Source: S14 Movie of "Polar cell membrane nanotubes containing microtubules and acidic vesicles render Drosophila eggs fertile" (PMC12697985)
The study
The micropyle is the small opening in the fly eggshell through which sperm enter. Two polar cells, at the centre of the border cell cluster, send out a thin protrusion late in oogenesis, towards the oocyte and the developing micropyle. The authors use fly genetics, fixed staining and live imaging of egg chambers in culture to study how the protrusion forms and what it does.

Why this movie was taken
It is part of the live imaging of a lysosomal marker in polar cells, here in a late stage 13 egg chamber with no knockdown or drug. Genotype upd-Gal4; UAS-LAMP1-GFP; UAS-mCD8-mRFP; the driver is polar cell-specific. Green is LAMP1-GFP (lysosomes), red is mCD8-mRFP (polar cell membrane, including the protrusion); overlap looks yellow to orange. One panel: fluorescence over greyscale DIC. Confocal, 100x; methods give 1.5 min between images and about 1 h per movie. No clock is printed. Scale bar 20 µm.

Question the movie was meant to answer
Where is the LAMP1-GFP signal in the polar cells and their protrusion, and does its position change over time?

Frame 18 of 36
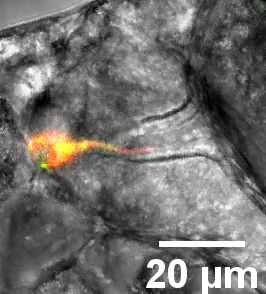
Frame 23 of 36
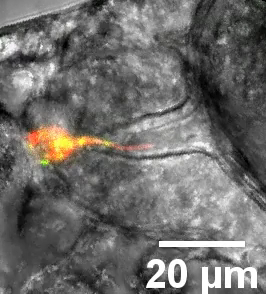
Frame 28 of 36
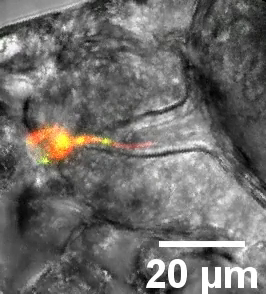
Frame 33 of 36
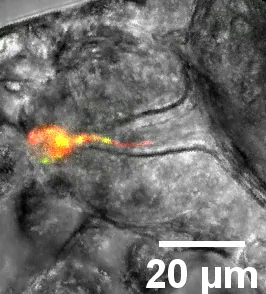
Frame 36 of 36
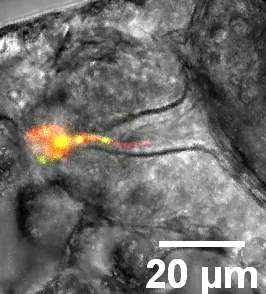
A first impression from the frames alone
A LAMP1 focus stops part-way along the protrusion, brightens, and stays for over 20 minutes. Seen: the retreating end tightens into a compact focus with more LAMP1 relative to mCD8 than the process around it. It brightens up to about frame 28 while the neck bead does not brighten with it, then keeps its place to the end. Its gain exceeds the faint signal lost distally. Inference: it may be a docking site or narrowing that catches lysosomes arriving from both sides, or several lysosomes fusing into one. It could also mark a future site of cutting or local digestion of the process, although no break is seen.

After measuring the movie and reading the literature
Lysosomes gather a third along egg-channel process
In one of three late fly egg chambers examined, lysosome signal in the thin process that polar cells send into the sperm-entry cone gathers into one spot about a third of the way along, brightens up to threefold, and then keeps its place some 11 µm short of the visible end; why it stops there is untested.

Late in oogenesis two polar cells push a thin process into the forming micropyle. The source paper argues that lysosomes travel down it and act at its tip to open the vitelline layer. In this movie LAMP1 instead gathers part-way along. This exact pattern was found in 1 of 3 chambers, and its cause is untested: no z-stack, bleaching, faster imaging or bskDN comparison was available.

The observation holds. S15 is the green channel of the same chamber, so LAMP1-GFP can be read without overlay. From frame 20 to 36 the spot sits 5.7 µm past the bright neck bead and 11 µm short of the membrane tip. Its raw signal rises 3.0-fold from frames 1-8 to frames 28-36, levelling off at about frame 29, while the bead stays flat. The membrane marker in the same stretch rises 1.75-fold, so focus or local volume contributes; LAMP1 relative to membrane rises about 1.6-fold.

Two details change the story. Part of the apparent retreat is the cell body pulling back as the process stretches; backward motion of the brightest point is about 1.6 µm, in frames 15-18. Weak maxima lie near the site early on, but they scatter, so prior occupation is uncertain.

Supply mainly from the cell side is the simplest reading. Distal loss covers 8% of the raw gain, or about 25% after scaling by the membrane marker, and LAMP1 between bead and spot rises. No vesicle is seen arriving. Narrowing and cutting have no support: membrane signal has a small local maximum at the spot and the process is unbroken at the end. Fusion cannot be judged.

Other chambers agree little. In S16/S17 a patch near the cone mouth brightens and remains, without a red reference. In S12/S13 a lasting LAMP1 segment lies near the far end of the process with no sustained growth, as the paper describes. In the main movie the spot lies just outside the blunt cone apex by eye; a cone-mouth checkpoint is possible but unlikely on this evidence.

The paper reports accumulation near the tip, back-and-forth motion and no fading, and says puncta extrude from the tip in this movie. Figs 8 and 9 plot neither position nor intensity, and Fig 8 stops at 30 min. For this one chamber, the bright late spot is not at the membrane tip. Lysosomes stalling at fixed places are known from dendrites and mutant axons. What is new is the place and time course in one polar cell process: a modest correction, worth z-stacks and a constriction marker.

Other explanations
1. Focal drift or tilt bringing an existing cluster into plane (about 25% as main cause, likely a contributor). For: red rises 1.2-1.75x along the process; weak early maxima near the site; no z-stack stated for these movies; DIC texture changes. Against: green rises 3.0x where red rises 1.75x; bead flat; distal green falls while distal red rises; steady position over 17 frames. Not excluded without z-stacks.
2. Tightening of LAMP1 already in the process, no new supply (about 10%). For: brightest point moves back about 1.6 µm in frames 15-18; distal loss up to 25% of the specific gain. Against: total process LAMP1 rises 1.9x; proximal stretch gains.
3. Local swelling, or mRFP held inside lysosomes. For: local mCD8 maximum. Compatible with the best explanation; cannot be separated from colour compression in the overlay.
4. Less acid quenching of GFP or new synthesis (about 5%). Against: bead unchanged, red also rises. Tag orientation not checked.
5. Bleaching, saturation, display scaling: rejected (flat bead, unclipped focus, gain in one region).

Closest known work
Nearest for this system: PMC12697985 (source, opened). Same cells and movie, accumulation near the tip, back-and-forth motion. New beyond it: measured position a third along, short of the tip, and growth, in 1 chamber.
Nearest for the behaviour: PMC6669925 (passages opened): LAMP1 lysosomes pause and stall long-term at F-actin patches in dendrites, by a physical barrier and myosin V. Same: lysosomes held at fixed places in a microtubule-rich process. Differs: neurons, landmark shown and tested.
PMC8748971 (passages opened): focal LAMP1 accumulations in axonal swellings form and resolve over about 3.8 h without JIP3. Differs: mutant neurons.
PMC7769618 (passages opened): fly testis nanotubes, receptor degraded in lysosomes of the receiving hub cells; a different event.
PMC6334976, PMC4944501: seen in search only, not opened.
What is left as new: only the place and time course in polar cells, n = 1.

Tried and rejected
Pure vesicle retreat: rejected in part; the cell body moves and the process stretches. Distal loss as main source: not enough, 8% raw or about 25% after mCD8 scaling. Narrowing: none seen, but red width of 4-8 px is optics- and codec-limited, so the measure could not show one. Half-width of the focus: fails in most frames before 19 because the maximum is not separated from the bead. S13 distal segment: sum 9,568 at frame 1, 13,185 at frame 19, 8,021 at frame 29, so no lasting growth. S12: green and red ends agree within 2-6 px in frames 1-17 (mostly threshold-dependent), 12-14 px apart at the lower red threshold in frames 21-29, which fits the paper's near-tip account for that chamber. S17 patch: 30-50 grey levels in frames 1-9, 68 at frame 10, about 103 at frames 16-20, unregistered and with no red reference, so focus drift is not excluded. S19 bskDN: not opened.

